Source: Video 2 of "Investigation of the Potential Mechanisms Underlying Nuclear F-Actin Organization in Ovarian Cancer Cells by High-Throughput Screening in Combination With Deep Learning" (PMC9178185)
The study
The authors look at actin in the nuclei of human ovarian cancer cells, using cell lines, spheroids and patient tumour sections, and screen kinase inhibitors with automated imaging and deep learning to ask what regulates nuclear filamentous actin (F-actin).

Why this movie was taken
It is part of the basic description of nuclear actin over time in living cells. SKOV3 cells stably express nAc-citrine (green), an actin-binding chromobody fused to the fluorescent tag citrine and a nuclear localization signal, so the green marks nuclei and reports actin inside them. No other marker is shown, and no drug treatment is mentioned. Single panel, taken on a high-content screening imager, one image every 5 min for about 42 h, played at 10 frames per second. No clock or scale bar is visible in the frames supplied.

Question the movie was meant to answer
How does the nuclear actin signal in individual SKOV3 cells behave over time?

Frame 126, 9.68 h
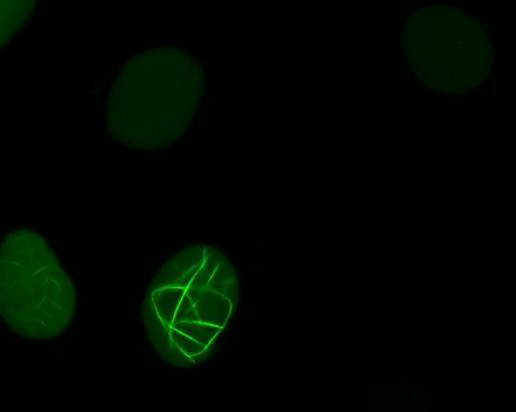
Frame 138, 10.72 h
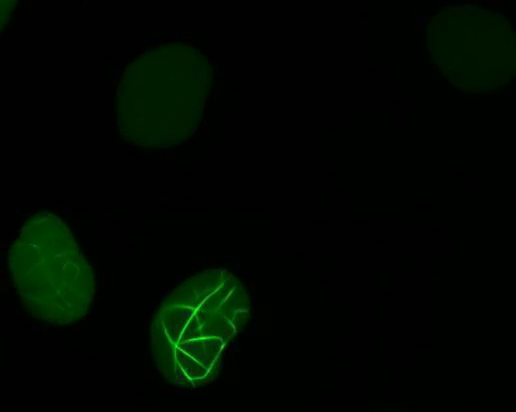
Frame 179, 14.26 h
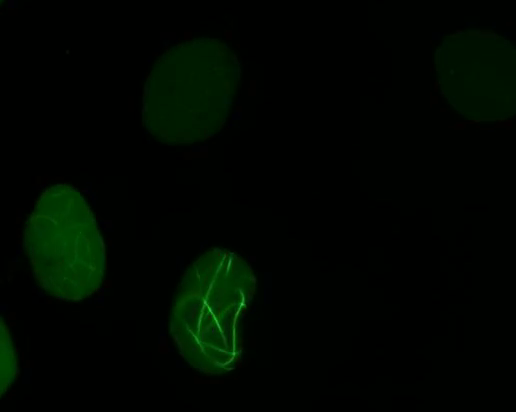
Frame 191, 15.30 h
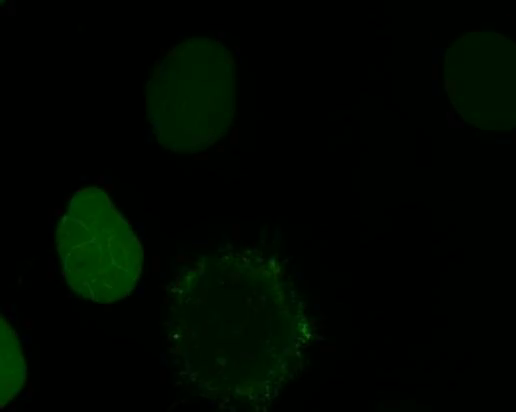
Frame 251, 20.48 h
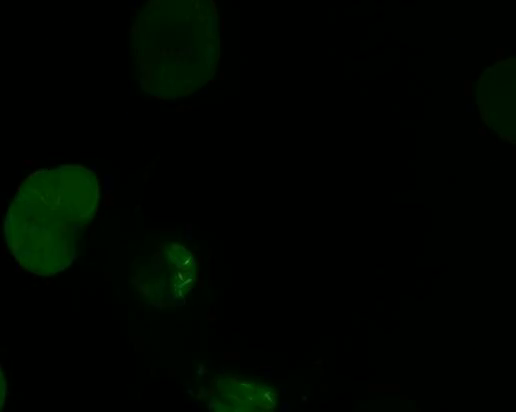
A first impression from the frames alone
Bundles that lasted about 15 h are almost gone within ten minutes of losing the nucleus. Notes from full-rate frames: bright crossed bundles at 15.12 h, two straight pieces left at 15.21 h, none at 15.30 h, when only a punctate rim remains. Since freed probe still marks the two pieces, probe loss alone is an incomplete explanation. Inference: the bundles' lifetime depends on the nuclear environment, and cytoplasmic severing or capping factors, or a mitotic kinase switch, dismantle them quickly. Competition for probe and rounding out of focus could exaggerate the speed.

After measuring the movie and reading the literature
Long-lived nuclear actin bundles dissolve as division starts
In four of five dividing ovarian cancer cells, nuclear actin bundles were reduced to pieces and disappeared from view within about five to ten minutes of the nuclear contents spilling out; in the fifth, bundles were lost but some bright clumps remained.

Untested first: no movie contains an interphase rupture, a perturbation or a z-stack, so why the bundles go cannot be decided.

Some SKOV3 cells carry nuclear actin bundles that the source paper calls remarkably long-lived. The first reader saw them vanish in one cell at division. That is confirmed. In S2 they are bright at frame 189, two pieces remain at 190, and none at 191; ridge signal 8116, 420, 0. The pieces move with the field, so they are not compression ghosts.

Across the three live movies, 4 of 5 scored cells lose all visible bundles within two frames. S1 frames 46-48 are clearest: network, short pieces, nothing, while a neighbour's filaments stay steady and the cell is still flat. S3 shows it at 204-206 and, cropped, at 92-94. The fifth cell, S1 494-498, loses its filaments but keeps bright clumps for at least four frames; what they are is unknown.

Could the bundles merely lose probe? I dimmed the last full network by the measured drop and re-detected it. In S1, 812-866 skeleton pixels should remain, but 177 do. In S2, 63-104 should, 28 do. In S3, 81-130 should, and 91 do: there the first step needs no disassembly. In the next step, however, S1 and S3 lose the rest to the detection floor while nuclear background hardly changes (48 to 47; 26 to 25). So disassembly is the better account, with dilution exaggerating the first step. Focus loss is unlikely in S1; in S3 the neighbour also weakened by about a fifth.

The bundles outlast the first leak, but that leak was partial: at S1 46 the nuclear background was 80 against 55 in the cytoplasm, evening out only at 47. The timing favours a trigger at or after leakage, but mitotic kinases and cytoplasmic severing factors both fit. Cofilin is a guess. '15 h' means presence of a network; single bundles were not tracked, and focus nearly failed at frames 29-30.

All figures and supplementary images were opened; none shows this loss. The nearest opened paper, zebrafish embryos, has nuclear F-actin surviving envelope breakdown and nearly gone about 37 s later. What is left as new is the same fate for long-lived bundles in a somatic cancer line: a new case of a known kind.

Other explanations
1. Probe dilution or competition (about 10% as main cause). For: nuclear background about halves in one frame, and in S3 the 204-205 step is fully accounted for by dimming (predicted 81-130, observed 91). Against: S1 812-866 predicted, 177 seen; S2 63-104 predicted, 28 seen; loss continues at constant background in S1 and S3. Slow unbinding or competition by cortical actin after mixing is not strictly excluded.
2. Focus loss or rounding (about 4%). For: single plane, focus jitter in S2, S3 neighbour also falls about 20% from 204 to 206. Against: S1 cell stays flat through frame 52, its neighbour is steady.
3. Video artefact (under 1%): pieces move with the field; seen in three movies.
4. Kinase switch versus cytoplasmic factors: no evidence separates them. CDK inhibitors raise the fraction of cells with nuclear F-actin in the paper's OVCA432 screen (Supplementary Figure S3B); that fits blocked division but also other effects, and is not a test.

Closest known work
Nearest: PMC10214854 (opened), zebrafish early embryos: nuclear F-actin peaks at envelope breakdown, remains as patches by the chromosomes, nearly gone about 37 s later. Same: survives breakdown briefly, then is lost fast. Different: embryonic, transient, patchy actin. Left as new: hours-long bundles in a somatic cancer line doing the same, with a short-piece intermediate.
PMC5788506 (opened), starfish oocyte: an F-actin network forms after breakdown and contracts by disassembly; different network and meiosis.
PMC12719554 (abstract only), mouse embryo: nuclear F-actin gathers chromosomes at breakdown by depolymerisation.
PMC5225641 (opened), Dictyostelium stress rods: about 90% gone 30 min after washout; no mitosis passage found.
PMC5053997 (opened), nuclear rods and filaments in disease models: only a lower mitotic index found.

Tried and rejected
Codec ghost (neighbour displacement): rejected. Late search at gain 4 for bundles in the rounded cell: none seen until daughter filaments near frame 244. Uniform dimming: rejected in S1, disfavoured in S2, not rejected for the first step in S3. My earlier statement that probe was already fully dispersed while bundles were intact did not hold up and is withdrawn. Not scored because cropped, nearly filament-free or clump-dominated: S2 lower-left cell, frames 33-36; S1 cells near 124 and 350; S3 cell at 333-335, which shows a few bright spots after leakage. Searches found no direct report in somatic cells, limited to open titles and abstracts.

